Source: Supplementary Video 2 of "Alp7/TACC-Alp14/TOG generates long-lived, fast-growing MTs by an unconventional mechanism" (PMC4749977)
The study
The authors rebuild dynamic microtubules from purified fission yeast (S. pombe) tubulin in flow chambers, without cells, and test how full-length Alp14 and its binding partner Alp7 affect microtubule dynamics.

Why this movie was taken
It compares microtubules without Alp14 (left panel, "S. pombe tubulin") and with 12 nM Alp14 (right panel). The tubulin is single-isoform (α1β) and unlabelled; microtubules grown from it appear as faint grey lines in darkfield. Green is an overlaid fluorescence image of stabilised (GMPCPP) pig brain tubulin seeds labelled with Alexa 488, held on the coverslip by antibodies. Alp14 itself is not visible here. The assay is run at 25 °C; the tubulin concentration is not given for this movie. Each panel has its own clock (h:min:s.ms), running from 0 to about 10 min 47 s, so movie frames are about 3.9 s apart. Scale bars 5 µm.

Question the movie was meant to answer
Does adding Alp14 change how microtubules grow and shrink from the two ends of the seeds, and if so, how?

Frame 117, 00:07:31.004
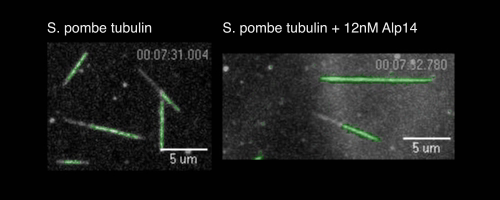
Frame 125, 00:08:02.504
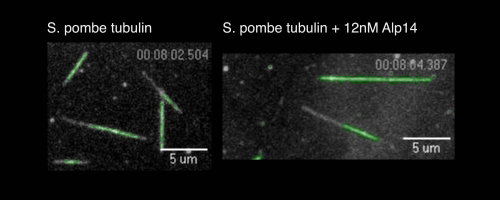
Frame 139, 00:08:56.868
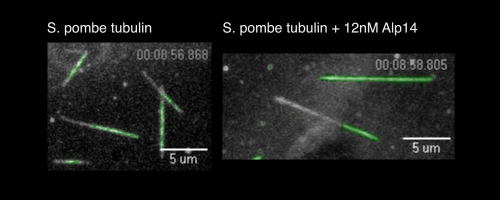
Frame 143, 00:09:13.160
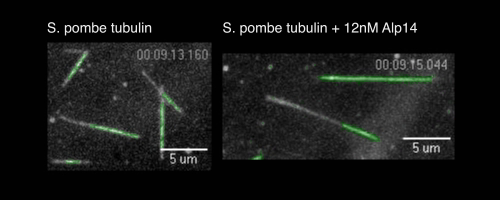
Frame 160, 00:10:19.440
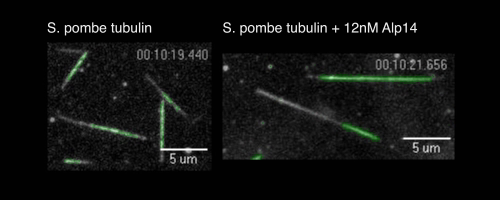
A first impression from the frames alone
One Alp14 microtubule switches between slow, fast and stalled growth states without catastrophe. My contact-sheet estimates of extension length are about 3.2 µm (7:21), 3.5 (7:40), 4.7 (8:04), 5.6 (8:20), 6.4 (8:36), 7.8 (8:59), 8.6 (9:15), 9.0 (9:35), 9.4 (10:10), 9.9 (10:22) and 10.1 (10:29), with almost no gain by 10:49. These look like separate phases: about 1-1.5 µm/min, then about 3 µm/min for roughly 95 s, then about 1 µm/min, then a near stall. A polymerase at fixed concentration would be expected to give one average rate with noise. Possible causes, all inference: a change in tip occupancy by Alp14, a change in tip or protofilament structure, or Alp14 collected along a longer lattice (though growth slows while the lattice is longest). Slowing without immediate collapse is notable, because slow addition should shorten the GTP cap.

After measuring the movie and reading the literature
One Alp14 microtubule changes growth speed in steps
One microtubule growing with the polymerase Alp14 went from slow to fast and back to slow growth without collapsing, which is real, but the authors already describe this stepwise growth and their Figure 4B is evidently a plot of this same microtubule.

One growth run of one microtubule with 12 nM Alp14 changes speed in large steps. What causes the steps cannot be tested here, because Alp14 is not visible.

After collapsing to its seed near frame 82, the upper-left end of the short seed grows to about 10 µm. Tracked along its contour after drift correction, it follows three straight phases: 23 nm/s until 464 s, 55 nm/s until 554 s, then 18 nm/s. One constant rate fits badly (rms 0.52 against 0.17 µm).

Two parts of the claim fall. The final 'near stall' rests on seven noisy points (6.8 ± 6.6 nm/s). 'Without catastrophe' is true of this run only: the same end collapsed twice before.

The step is far outside what Alp14-free ends do. Local 60 s speeds vary by 45 nm/s in this run and by 4-11 nm/s in all 10 Alp14-free runs measured. Formal change-point tests alone would mislead, because 7 of those 10 runs also 'prefer' small breaks. Large steps are also not universal with Alp14. The two earlier runs of the same end had none. At 50 nM in Movie 3, two of five runs broke clearly, but with speed ranges barely above the Alp14-free ones.

Focus does not explain it. The outer half brightens between about frames 130 and 160 and dims as it shifts sideways, but length does not jump there and neither break falls then.

The likeliest cause is a change in how much Alp14 sits on the tip, since growth rate follows tip Alp14-GFP signal in Fig. 4E. A change in tip structure is not excluded, and the fast phase exceeds the occupancy model's fully loaded speed of about 41 nm/s (Fig. S1A). Surviving the slowdown is unremarkable, because Alp14-free microtubules grow for minutes at still lower speeds.

None of this is new. The paper calls Alp14-driven growth 'episodic' and suspects loading and unloading of Alp14 at about one per minute. Fig. 4B draws dotted lines over a slow-fast-slow kymograph. Its two earlier collapses, two break times and fixed speck all match mine, so it is almost certainly this microtubule. What I add is the rate of each phase and an Alp14-free comparison, which refine a published result. The 55 nm/s value, above the range plotted for 12 nM in Fig. 4C, is a note from one run with an unverified scale and no stated tubulin concentration.

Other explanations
1. Tip or protofilament structure change at constant occupancy (about 22%). For: exposed GDP-tubulin widens growth fluctuations without polymerase (PMC9064298); the fast rate exceeds the occupancy model's maximum. Against: no step of this size in 10 Alp14-free runs. Not excluded.
2. Focus or projection artefact (under 5%). For: the distal part is brighter from about frame 130 to 160, sways, and dims at 160-161. Against: contour length does not jump at the dimming, and neither break (frames about 120 and 143) falls there.
3. A second microtubule bundling or annealing (under 5%). For: distal brightening. Against: the tip advances steadily for about 90 s and not in one jump; brightness later largely evens out with length kept.
4. Alp14 gathered on a longer lattice (under 5%). Against: growth is slow (18 nm/s) when the microtubule is longest.
5. Clock or splice artefact (under 1%). Against: clock steady at about 3.9 s per frame, no two successive frames identical.

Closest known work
PMC4749977 (opened; the source) is the nearest: same effect, same suggested cause, and evidently the same microtubule (Fig. 4B). Left over: rates for each phase of this example, the change-point fit and the comparison with 10 Alp14-free runs; these refine it and are not a new finding.
PMC9064298 (opened, excerpts): growth fluctuations of single brain-tubulin microtubules from GTPase activity, no polymerase. Same theme, different cause.
PMC5999394 (opened, excerpts): Stu2 end residence and activity per polymerase. Same family; no episodic phases in the passages read.
PMC13541299 (not opened, abstract only): kinetic model of Stu2 activity.

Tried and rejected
- A separate final stall: within error of the phase before it; three and four breaks give worse BIC.
- BIC as proof that Alp14 causes switching: rejected, since 7 of 10 Alp14-free runs also prefer extra breaks. Replaced by 60 s slope range.
- Distal brightening as a mark of lattice made in the fast phase: it largely evens out by frames 161-167.
- Short 'fast' segments (about 24 s, 14-21 nm/s) in Alp14-free fits: about 0.3-0.5 µm, at the minimum segment length allowed.
- Long seed in the Alp14 panel: its ends gave no usable trace with my tracker, so they are not counted.
- Movie 3 second seed, later run: tracker failed. Movie 3 Alp7 panel: not fitted.

